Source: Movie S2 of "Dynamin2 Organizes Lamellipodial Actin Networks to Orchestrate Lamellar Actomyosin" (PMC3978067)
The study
The authors deplete the large GTPase dynamin2 from cultured human U2-OS osteosarcoma cells with siRNA, re-express normal or mutant versions, and film living cells to ask whether and how dynamin2 affects actin networks near the cell edge.

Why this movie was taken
It is a localization movie for the normal protein. The cell was depleted of its own dynamin2 and transiently expresses low amounts of GFP-tagged wild-type rat dynamin2 (GFP-WT-dyn2, green) and mCherry-α-actinin (red), used as a marker for actin filaments. Cells were plated on fibronectin-coated glass. Three stacked panels show the same field: top, colour merge; middle, GFP-WT-dyn2 alone in grey; bottom, mCherry-α-actinin alone in grey. Live fluorescence imaging at a single focal plane, one frame every 3 s; playback is 60 times real time. The file has 141 frames, so about 7 min if none were dropped. No clock or scale bar is visible in the frames supplied.

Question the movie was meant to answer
Where in the cell is wild-type dynamin2 found, and does its distribution change over time relative to α-actinin and to movements of the cell edge?

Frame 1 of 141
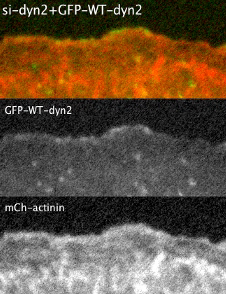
The margin of this U2-OS cell is a thin, actin-filled sheet spread on fibronectin. In such cells, Arp2/3-driven polymerisation in the lamellipodium pushes the membrane outward while the network flows rearward. Behind it, in the lamella, myosin II and crosslinkers such as α-actinin organise filaments into contractile bundles anchored at adhesions. Dynamin2 is a GTPase that assembles on curved membranes and cuts endocytic vesicles free; its proline-rich tail also binds actin regulators such as cortactin [PMC3236215], so it could act on the edge network itself. With the cell's own dynamin2 depleted, the GFP-tagged rat protein can show where the working enzyme resides and whether it follows edge movement.

At the start, dynamin2 occupies three pools: a diffuse cytosolic one, scattered puncta behind the edge that are probably endocytic sites, and a thin, uneven rim at the margin. The rim is strongest along a rounded bulge and weak along the neighbouring edge, though a single frame cannot show whether the bulge is advancing. α-Actinin also lines the margin, but it is densest deeper in, in thick streaks and patches that probably mark lamellar bundles. Dynamin2 shows no matching enrichment on most of these, so it does not simply follow α-actinin density. A thicker bulge, or one with more folded membrane, could also raise the rim signal.

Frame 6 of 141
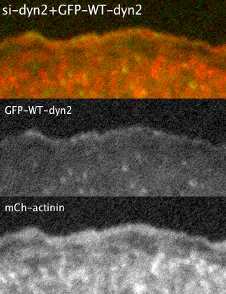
The cell is shifting protrusion along its margin, and dynamin2 shifts with it. Over about 15 s the crest of the original bulge barely advances while both its flanks push outward, broadening it into a gentle arch. A second small bulge grows further along the edge, to the left, where the margin had been nearly flat. Dynamin2 fades from the stalled crest, lines the advancing flanks as short, patchy segments, then becomes prominent on the new bulge. The dynamin2 signal inside the cell changes by less than a tenth over these 15 s, so overall dimming cannot explain this redistribution. It suggests that dynamin2 exchanges quickly from the cytosol onto sites of active protrusion, probably with newly assembling actin, although membrane folding or thickness could contribute.

α-Actinin also fills the new protrusion, but as a broader band, and its thick lamellar streak stays nearly fixed, as expected of an anchored bundle. Behind the edge, some dynamin2 puncta brighten and fade within seconds while others persist, consistent with endocytic sites at different stages.

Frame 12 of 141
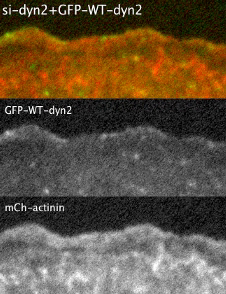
The left-hand protrusion advances, stalls at its tip and then spreads sideways, and dynamin2 follows the part that is still moving. For roughly the first 6–9 s the crest pushes out, and dynamin2 fills it as a bright cap. Once the crest slows, dynamin2 thins there and separates into two flank segments that travel outward as the bulge widens, ending as a bright patch on one side and a streak on the other. A third, small protrusion farther right also gains dynamin2, while the shoulder between the two main bulges loses most of its signal and draws back slightly.

This resembles the laterally spreading actin-assembly waves known from other cells, with dynamin2 probably binding newly made network or its regulators, though nothing here shows it drives protrusion. α-Actinin stays in the stalled crest after dynamin2 has declined, which argues against thickness alone and suggests it marks longer-lived, crosslinked actin. Its lamellar streak remains in place.

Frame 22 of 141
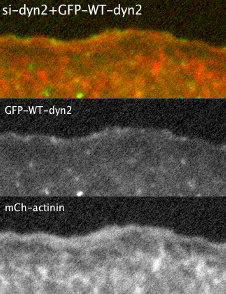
The margin is reversing: the left protrusion collapses while the right one extends along its left shoulder. On the left bulge, dynamin2 thins first. The crest then sinks back almost to the level of its neighbours, while the α-actinin band remains, so the crosslinked network outlasts the dynamin2 and is probably carried rearward by contraction or flow.

On the right bulge, dynamin2 gathers as a row of spots along the left shoulder, merges into a rim as that shoulder pushes out, and thins by the end of the interval; a weaker segment moves down the opposite flank. This again suggests recruitment to fresh, short-lived network. The match is not strict: dynamin2 also brightens in the trough between the bulges, where the edge makes little net advance, perhaps marking a brief restart.

Behind the edge, two puncta flare and fade within roughly 10–20 s while another keeps brightening, as expected of asynchronous endocytic events, seemingly independent of the edge cycle.

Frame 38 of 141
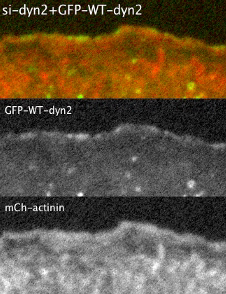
The margin restarts protrusion where it had stalled, then spreads it sideways. The far part of the right flank edges out first, lined by dynamin2 within the first 6–12 s. On the plateau of the right bulge, dynamin2 reappears as a small cap within about 15 s and brightens as a narrow new crest pushes out. It then thins at the top and persists on the shoulders, while further segments appear successively down the right flank, as if activity travels outward. The collapsed left bulge also re-extends, and dynamin2 on its inner shoulder shifts into the trough, which fills and advances.

Recruitment therefore repeats with each local cycle, strengthening the link to renewed, probably Arp2/3-driven, assembly. Over this interval dynamin2 is brightest about 3–6 s after each stretch moves fastest, so it peaks with or just after advance rather than ahead of it, as expected of a protein joining network that has already formed. α-Actinin forms a more continuous band through crest and trough, without matching dynamin2's bright segments, and its anchored streak barely moves.

Inside the cell, two dynamin2 puncta flare and disappear within about 15 s, while another grows over the interval and one near the bottom persists: probably membrane-trafficking sites with different lifetimes, not tied to edge advance.

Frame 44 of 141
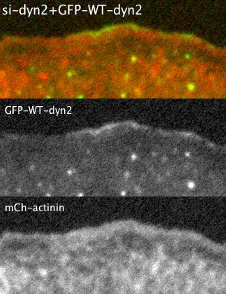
Protrusion now spreads along the margin toward the stalled crest as well as away from it. Dynamin2 in the trough first extends toward the right bulge, then climbs its left shoulder as a bright segment over about 10 s. The trough and shoulder push out as it passes, merging into one broad slope. The crest, which has meanwhile lost most of its dynamin2, regains it and advances slightly, while the left margin behind loses signal and sinks back. Other segments move down the right flank as it bulges outward. Because dynamin2 leaves one stretch as it appears on the next, successive local recruitment to newly assembling actin is likelier than one patch sliding along.

α-Actinin fills the new slope as a broad band without these moving segments, and its lamellar streak stays in place but looks less distinct.

Deeper in, one dynamin2 punctum flares and fades, another brightens and persists, and several others brighten late, consistent with asynchronous endocytic events, though focus may sharpen the last ones.

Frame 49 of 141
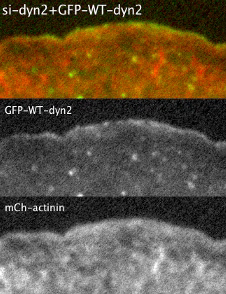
Protrusion now passes over the stalled crest and onto its far side, turning a peaked margin into a broad dome. Both flanks push outward over about 15 s while the crest itself gains little. Dynamin2 first lines the left shoulder, then lies on both sides of a weak crest, and finally is strongest from the crest down the right flank. The left shoulder's rim meanwhile breaks up and becomes more diffuse, with some signal just behind the edge, perhaps on network flowing rearward or in a small membrane fold. Arrival on the right flank before the crest refills fits successive local recruitment better than one sliding patch.

A notch deepens where the dome meets the left margin, and a short dynamin2 segment appears beside it as that stretch edges forward.

α-Actinin fills the dome as a continuous band. Its lamellar streak holds position and looks sharper again, so its earlier blurring was probably focus rather than disassembly.

Deeper in, the brightest dynamin2 punctum shrinks sharply and another disappears, while two others persist, again without matching the edge.

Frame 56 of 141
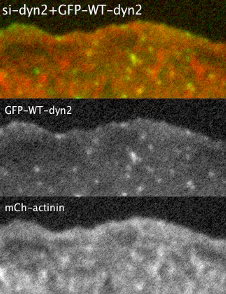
The margin hands protrusion to the left: the once-flat left edge pushes out into a tall bulge within about 20 s, while the dome's left shoulder draws back and its crest holds still. Dynamin2 brightens along the left edge as beaded segments during the first small advance, joins into a rim as the bulge rises, then weakens at its top. Late on, a dynamin2 spot appears in the trough beside it. The retreating shoulder loses its rim early, and the crest and right flank fade after brief segments. Recruitment thus accompanies the start of a new cycle, consistent with binding to young network, and α-actinin still covers both active and quiet edges as a band.

Deeper in, the central dynamin2 punctum flares, persists and elongates. A small α-actinin spot, already faintly present there at the start of the interval, brightens with the flare and weakens with it. That suggests local actin assembly at an endocytic or other membrane site, though signal bleed-through is possible. A neighbouring bright punctum disappears. The lamellar α-actinin streak looks shorter and less distinct, through remodelling or focus.

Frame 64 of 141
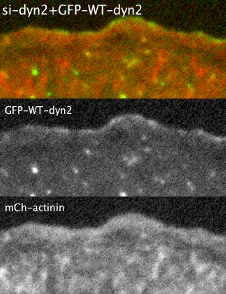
The margin hands protrusion back to the trough and dome. Over about 24 s the left bulge flattens: its outer side sinks, while its inner side holds and the trough next to it pushes out. Dynamin2's single spot in the trough lengthens into a segment within one frame, broadens rearward as the trough fills, then thins and spreads as a rim along the flattened edge. It also gathers on the dome's left shoulder and crest, which then rise into a narrower, taller bulge, while the right shoulder slips back slightly. Farther right, a dynamin2-lined stretch creeps forward. This is another round of local recruitment, probably to new actin network; α-actinin again fills the bulge as a broad band.

Deeper in, the central dynamin2 site resolves into several spots, then fades to a diffuse cluster, perhaps a clustered or fragmenting membrane site. A punctum to its left brightens sharply and persists without obvious α-actinin, which makes bleed-through a less likely source of the central α-actinin spot. The lamellar streak is distinct again, so its earlier shortening was probably focus.

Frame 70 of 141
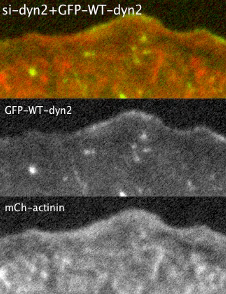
The margin concentrates protrusion on the dome while the ground to its left withdraws. Dynamin2 fades from the left rim within about 6 s, leaving a brief, diffuse haze behind the edge as that stretch sinks back. Over the same time it brightens in the trough and climbs the dome's left shoulder, weakens, then lines the shoulder again as the slope fills and the crest rises. Farther right, a dynamin2-lined stretch bulges outward and the signal passes down its far flank, while a quiet notch deepens between it and the dome. Repeated recruitment to young actin still fits; α-actinin persists across advancing and retreating edges.

Deeper in, the bright left punctum transiently resolves into two spots and becomes compact again, suggesting a clustered membrane site. Two other spots become linked by a faint dynamin2 line, perhaps a membrane tubule or decorated actin bundle. Under the dome, a brightening dynamin2 punctum briefly coincides with an α-actinin spot, supporting local actin assembly at some trafficking sites.

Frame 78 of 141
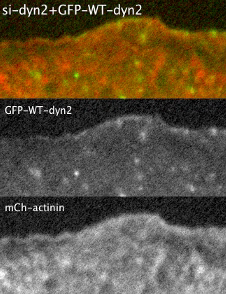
The dome's crest loses height while activity moves to its right side, and the left edge keeps sinking. Over about 12 s dynamin2 thins on the crest, lines the hollow beyond the dome, and gathers on the right shoulder, which edges outward and runs down to the foot of that flank as a dynamin2-lined corner. The corner is steep partly because the shoulder pushes out and largely because the crest beside it draws back and flattens. Farther right, a dynamin2-lined stretch also advances. In the last 6–9 s dynamin2 returns as a rim across the flattened crest, in patches to its left and along the foot of the left slope, although none of these is advancing, so recruitment can occur without net protrusion. α-Actinin fills the corner and remains across the quiet crest.

Deeper in, the dynamin2 punctum under the dome brightens together with its α-actinin spot for roughly 9 s, then both weaken, strengthening the case for transient actin assembly there. The large left punctum elongates and disperses without a comparable α-actinin spot. The faint line is gone within about 6 s as a compact spot forms near its upper end and persists, which favours a short-lived membrane tubule over a stable bundle, though not conclusively.

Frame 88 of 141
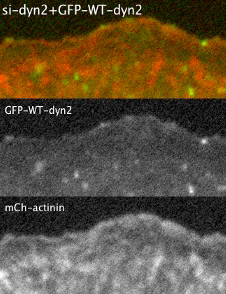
The margin fills in the hollow at the foot of the dome's right flank, then withdraws just beyond it. Dynamin2 thins on the crest as it brightens in the hollow, then climbs toward the steep corner within about 9 s. The hollow pushes out into a smooth slope, and after a brief weakening a second dynamin2 segment appears there and fades by the end. α-Actinin remains a thick band on that slope, again suggesting that dynamin2 binds young network while crosslinked actin lasts longer.

Farther right the edge sinks into a notch, where a compact dynamin2 spot builds just behind the margin over the last 6 s, with at most a weak local rise in α-actinin. It could mark a membrane-retrieval site or the start of another round, as the earlier trough spot did. A small dynamin2 patch accompanies slight advance at the far left.

Deeper in, the dynamin2 punctum under the dome disappears. The large left punctum condenses and brightens briefly before becoming diffuse again, so its earlier dispersal was not its end; focus may contribute. Another, at the lower right, brightens and persists independently of the edge.

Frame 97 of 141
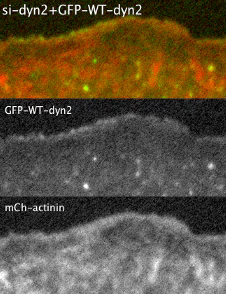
The margin broadens the dome by extending both flanks while its crest barely advances. Dynamin2 first lines the upper left shoulder, then concentrates at the slope's foot by about 15 s. It next reappears higher up, and finally forms a nearly continuous rim from the left edge to the crest as the hollow fills into a gentle ramp. On the right, dynamin2 brightens as the shoulder swells into a steep corner, then fades there. This again fits successive recruitment to young network; α-actinin keeps a broad band at the faded corner.

The bright dynamin2 spot in the right notch loses about half its signal within 3 s and is nearly gone by 6 s, and the notch then levels out. That is compatible with a brief restart or membrane scission, but no lasting rim builds there.

Deeper in, the diffuse left dynamin2 site and the lower-right punctum fade, while a central-left punctum condenses and brightens and another grows at the far right. Two spots under the dome become linked by a faint line, perhaps another membrane tubule, though closely spaced sites are possible.

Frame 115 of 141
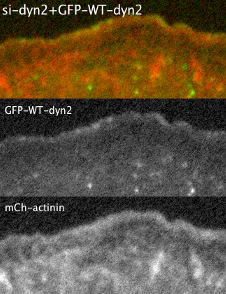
The margin carries protrusion down the dome's right flank and past it, moving the edge beyond the old corner well outward in about 54 s. Dynamin2 brightens on the steep corner, reaches its foot and the neighbouring edge within about 9 s, and the corner fills into a smooth slope. A strong segment then lines the lower slope as it swells into a secondary bulge, and weakens within about 9 s. The flank above it loses dynamin2 and becomes a notch. Meanwhile the left slope loses its rim and regains it by the end with little net advance, as dynamin2 also returns to the crest's right shoulder. α-Actinin outlasts dynamin2 in the new bulge, again fitting transient recruitment to young network.

Deeper in, two left puncta flare and vanish, but the bright central-left one persists throughout, possibly a stable or repeatedly used membrane site. Under the dome the linking line disappears while separate spots flare at different times, which favours neighbouring sites over the tubule suggested earlier. The lamellar α-actinin streak stays anchored.

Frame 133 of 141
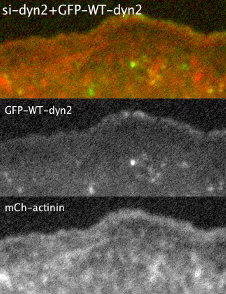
The margin first repairs its notch, then returns protrusion to the dome's left shoulder and crest. Dynamin2 brightens across the right-hand notch within about 9 s as it fills, then breaks up, with a streak left behind the edge beside a dense α-actinin patch, perhaps older network flowing rearward or condensing. After the left slope has drawn back, dynamin2 lines a small advance on the left edge, then the steep left shoulder, and finally gathers in patches on the rising crest as the left edge fades. This successive pattern again favours local recruitment to young network, while α-actinin remains a continuous band.

Deeper in, a faint dynamin2 spot becomes compact and very bright from one frame to the next, within 3 s, and persists without a clear α-actinin counterpart, probably a membrane-trafficking site. The central-left site persists but repeatedly elongates or doubles, suggesting a clustered or reused site. Other dynamin2 spots cluster beside the lamellar α-actinin streak, which ends up patchier; remodelling is possible, though earlier focus changes looked similar.

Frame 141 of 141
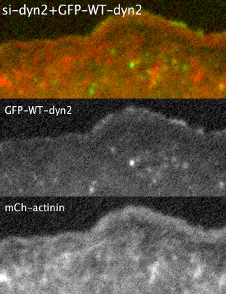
The margin completes another cycle: the crest and its right shoulder push out for roughly 9–15 s and then slow, while the left margin keeps sinking, so the dome's left shoulder steepens without advancing much itself. Dynamin2 patches on the crest spread into a rim that passes onto the right shoulder as it advances, then thin at the top. Dynamin2 meanwhile lines the steepening left shoulder. On the right flank a small spot appears at the foot, and then the rim reaches mid-flank and ends as a bright segment there, where the edge swells slightly. Activity therefore spreads outward from the crest here, like the earlier lateral waves, although the separate foot spot shows that dynamin2 can also gather ahead of it. α-Actinin remains a broad, continuous band.

Deeper in, the very bright dynamin2 punctum stays put while a faint arm extends from it to a small spot within about 15 s, then shortens. This could be a transient membrane tubule, though aligned neighbouring sites remain possible. The central-left site still doubles, and a new punctum appears late under the left shoulder.

Across the movie, wild-type dynamin2 occupies trafficking-like puncta and a changing rim that accompanies many, though not all, local protrusions. Whether it helps build the network requires comparison with depleted or mutant cells.

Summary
The thin margin of this U2-OS cell moves by local cycles in which one stretch protrudes, stalls and passes activity to its neighbours. Wild-type dynamin2 is redistributed with these cycles. It lined a bulge at 0 s, moved to the flanks and a new left bulge by 15–33 s, and returned to a restarting crest and trough by about 111 s. A left bulge rose by 165 s, flattened from its outer side by 189 s and had sunk by about 222 s, as the dome regained dynamin2. The left edge ended further back than it began, while the dome and the margin to its right gained ground, with dynamin2 on the dome's left shoulder and right flank at 420 s.

At any one point dynamin2 stayed high for roughly 10 s around a burst of advance, and it was brightest about 3–6 s after the edge moved fastest. This fits exchange from the cytosol onto young, probably Arp2/3-built actin. α-Actinin remained as a broader band through advance, stall and retreat and showed no such peak, as expected of longer-lived crosslinked network; its main lamellar streak stayed close to its starting place. Deeper dynamin2 puncta, probably endocytic or other trafficking sites, appeared and vanished on their own schedules.

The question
Wild-type dynamin2 occupies the cytosol, scattered puncta and a discontinuous rim at the cell edge. Its distribution does change: rim segments shift within seconds and accompany many protrusions (frames 6–12, 38–49, 56–64, 97–115, 133–141), then often thin while α-actinin persists (frames 12, 22, 115). Where the rim was brightest (top 15%), the edge was advancing in about 79% of cases, against 36% elsewhere. The match is imperfect, because dynamin2 also appeared without clear advance (frames 22, 78, 88).

The movie therefore answers location and change clearly, and shows that the dynamin2 peak follows fast protrusion by one or two frames, in every part of the margin and the movie tested. That order argues against dynamin2 accumulation being the trigger of each advance, but does not exclude a role in strengthening or organising the network. Thickness alone is unlikely: α-actinin does not behave this way, and in another epithelial cell line the edge was inferred to thin as it speeds up [PMC5923236]. In a companion movie, dynamin2 lacking its proline-rich domain, the part that binds partners such as cortactin [PMC3236215], forms no comparable rim and does not rise with edge speed. This is still one field of one cell, and it cannot show whether dynamin2 causes protrusion or binds actin directly.

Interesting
1. Dynamin2 segments appear successively along the margin, sometimes toward a stalled crest (frames 38–49). On average both edge advance and dynamin2 travel one way, from the left bulge toward the dome and down its right flank, at about 1% of the imaged width per frame; the bias is weaker in the last third. This could reflect an excitable actin-assembly wave. I am fairly confident of the pattern but not the mechanism. Kymographs of dynamin2, an Arp2/3 marker and edge velocity at faster sampling, with Arp2/3 inhibition, would test it.

2. Some puncta under the dome coincided with α-actinin spots (frames 49–56, 68–77), while equally bright or brighter ones did not (frames 60–67, 94–114, 129–141). Bleed-through therefore cannot be the main source, and actin may assemble at only some trafficking sites. Long-lived puncta may be plaques or reused sites rather than single pits; in fibroblasts, coated plaques last minutes and recruit more Arp2/3 and cortactin than pits do [PMC2731173]. Confidence is moderate, since spots are few. TIRF with clathrin and F-actin markers would test it.

3. A compact dynamin2 spot built up over about 6 s just behind an edge notch (brightest at frame 88, 261 s) and faded over the next 6 s. It could be membrane retrieval or a failed protrusion restart. Confidence is low from one event. Subsecond imaging with membrane and clathrin markers, and a GTPase-defective dynamin2, could separate these.

